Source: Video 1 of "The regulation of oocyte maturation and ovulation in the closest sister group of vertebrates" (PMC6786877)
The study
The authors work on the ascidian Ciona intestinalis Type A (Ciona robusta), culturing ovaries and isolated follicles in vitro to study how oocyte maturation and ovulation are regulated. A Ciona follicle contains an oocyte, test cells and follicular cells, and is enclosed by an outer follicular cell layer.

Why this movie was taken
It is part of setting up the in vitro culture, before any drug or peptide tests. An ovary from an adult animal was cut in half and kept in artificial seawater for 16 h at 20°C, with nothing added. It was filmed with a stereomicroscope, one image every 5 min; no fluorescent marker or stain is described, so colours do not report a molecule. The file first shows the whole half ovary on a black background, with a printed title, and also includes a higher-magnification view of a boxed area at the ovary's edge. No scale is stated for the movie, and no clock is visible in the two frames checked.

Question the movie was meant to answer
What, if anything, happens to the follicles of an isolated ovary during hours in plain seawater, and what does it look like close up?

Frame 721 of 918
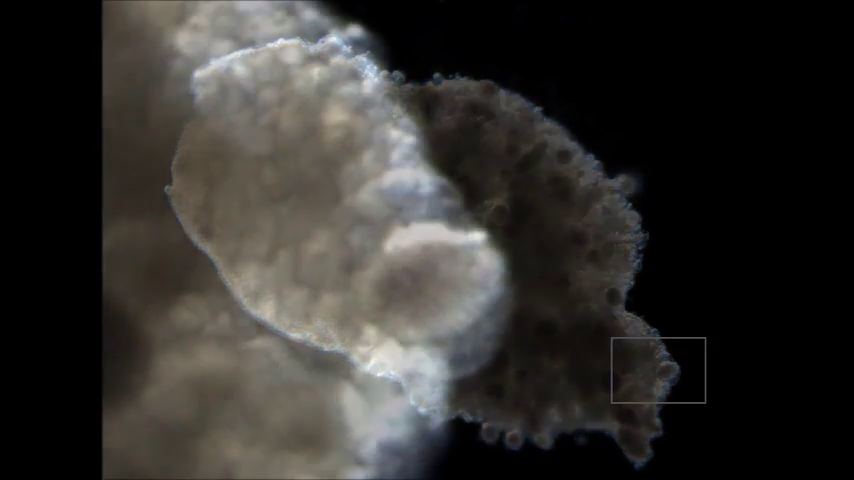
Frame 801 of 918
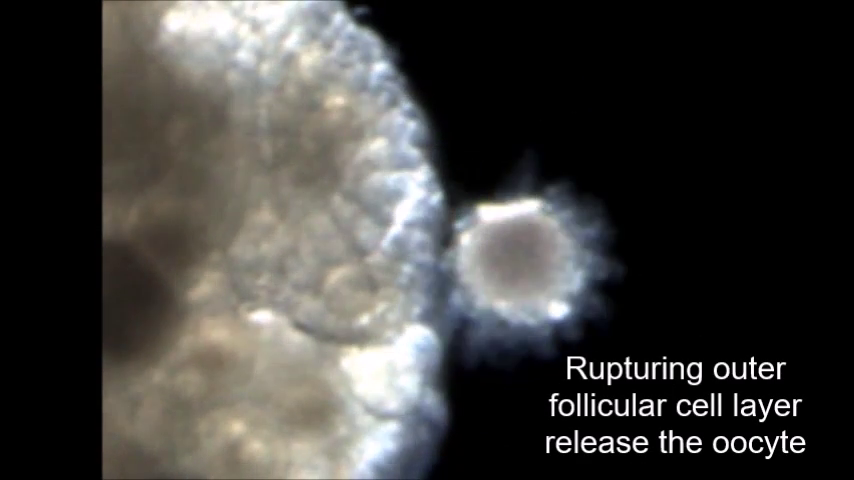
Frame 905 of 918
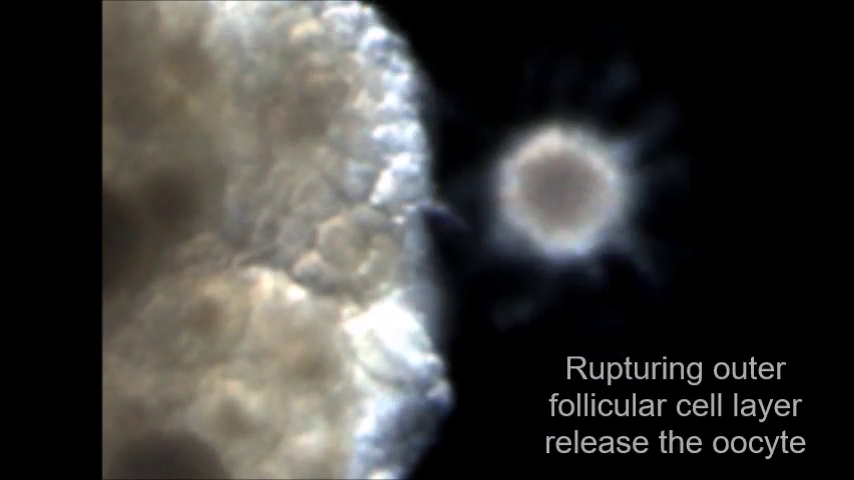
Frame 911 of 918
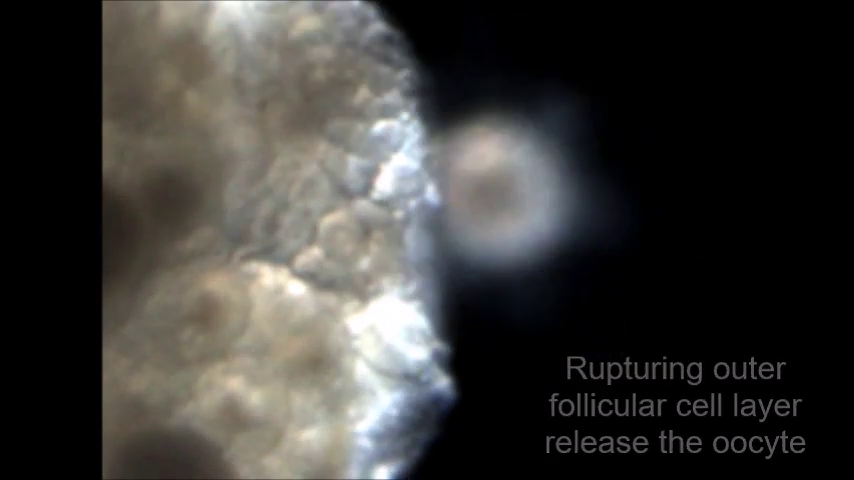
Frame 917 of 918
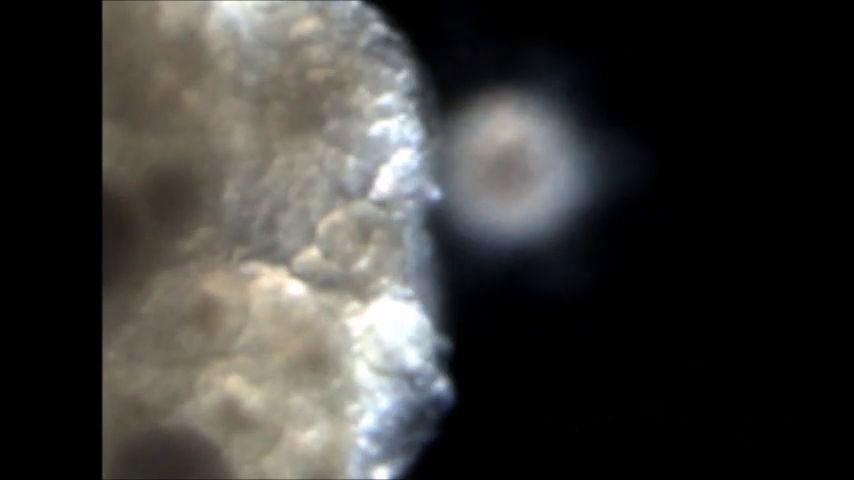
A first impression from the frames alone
The follicular coat unfolds first on the water-facing side and keeps lengthening for hours. Seen: at 786 and 801 projections are clearest on the face away from the ovary, while the side near the tissue is almost bare. From 812 to 890 they show around more of the egg and become long, curved and finer. Inference: extension is slow and spatially ordered, so it is not a single elastic spring-back. The outward face may be freed first, seawater contact may trigger cell expansion, or contact with tissue may hold the other side back. Brightness of the ovary edge and focus could hide spikes on the near side.

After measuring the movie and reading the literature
Sea squirt egg coat spreads for hours
After a sea squirt egg bursts out of its outer wrapping, the longest fingers of its cell coat go on reaching outward for hours (3 of 4 eggs followed), but the one-sided start also occurs away from the ovary and the paper already draws it as the wrapping peeling off from one end.

A Ciona egg leaves the ovary when its outer follicular layer breaks, exposing a fringe of inner follicular cells. The first reader proposed that the fringe unfolds first on the water-facing side and lengthens for hours.

The tests that would settle the cause (hand-freed eggs, inhibitors, several focal planes) cannot be run on these movies. The side touching the ovary cannot be measured either: stray light stays far above threshold and the gap is narrower than the halo. That side is hidden, not shown to be bare.

The time scale is real. Each image is held for three frames, and the paper stamps this egg's escape at 115-120 min and its last sharp view at 305 min. The longest outward tips go from 37 px past the egg ring to 49 at 1 h, 62 at 2 h and 74 at 3.2 h, though with no gain in the first half hour. The median rises to about 41 px and falls to 27, as a packed coat breaks into sparser fingers. Tips advance; the whole coat does not thicken.

Open-water follicles give the comparison. In 3 of 3, fingers first emerge where the outer layer opens while the rest is covered; in Video 2 this was measured 18 min before release. A lopsided start therefore needs neither seawater on one face nor an ovary. Long outward movement of tips recurs in Videos 3 and 4, so in 3 of 4 eggs altogether; Video 2, followed for 55 min, gains only 5 px. Two unovulated follicles show no fringe.

The simplest account is that the layer slides back from one pole, as Fig. 1C draws, and that a slower separation and extension follows. Some measurements resist it. In Video 3 the breach was at the bottom, yet after release the bottom and left stayed smooth for about 15-20 min while the right was lobed; the egg may have rotated, but this was not tracked. Medians are almost flat in Videos 3 and 4, and much of the coat's height exists before rupture. Splaying, focus or decay could explain part of the effect. Vacuole swelling is plausible because finished fingers are highly vacuolated, but it is untested.

The paper prints the lengthening egg without remarking on it in the passages read, and the floating fingers are established (PMC2625397). Only a measured time course might be new, so interest is low.

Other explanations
1. Seawater contact starts growth on the outward face. For: first fingers face the water in the main movie (1 egg). Against: 3 of 3 open-water follicles also begin at one place although surrounded by seawater. About 10% as cause of the asymmetry; contact could still permit lengthening everywhere, untested.
2. The ovary hides or holds back the near side. Hiding: about 80%, from the glare and narrow gap. Restraint: untestable here.
3. Purely elastic spring-back. Fits the first minutes, and the fact that most of the coat height exists before rupture. Fits poorly with tips moving out after 1 h in 3 of 4 eggs. About 10% as the whole story.
4. Splaying and thinning of packed cells, or fingers swinging into the focal plane, without growth. Fits the flat or falling medians and flat sectors in Video 3; the rising tip percentile is against it as the whole story. About 25%.
5. Degeneration in long culture: Ciona follicle cells undergo apoptosis, and late fingers are sparse and curved. About 15% as a contributor.

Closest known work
PMC6786877 (source; passages and Figs 1, 3, 6 opened) is nearest: same egg, same images with times, same spatial order drawn. Left over: a measured time course of the fingertips.
PMC2625397 (passages opened): about 60 inner follicular cells form the bases of 80 µm-high, highly vacuolated finger-like floating structures on the Ciona egg. Same end state; no account found of how they extend after ovulation.
PMC8149874 (passages opened): cionin-induced ovulation scored by outer-layer rupture; no finger lengthening in passages read; its supplemental video was not available here.
PMC9917126 (keyword search inside): pH and egg competence; nothing returned on follicle-cell shape.
PMC8849226 (passages opened): fertilisation review; nothing on extension.
Older work on ascidian follicle-cell buoyancy is recalled only and was not found in the searches.

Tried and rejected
First segmentation by brightness merged egg and ovary (radius 35-62 px), discarded for a fitted ring. Ring fitting wandered in Video 3, so oocyte colour was used. Tissue-side spike length: unmeasurable. Other eggs in the whole-ovary view are too small and defocused to test direction, so direction beside the ovary rests on 1 egg. Rotation of the Video 3 egg at release was not tracked. Upward roughness early in Videos 2 and 3 is contaminated by debris and the cast-off layer. No micrometres given: by eye, the scale bars of 1B and 1C imply different egg sizes.

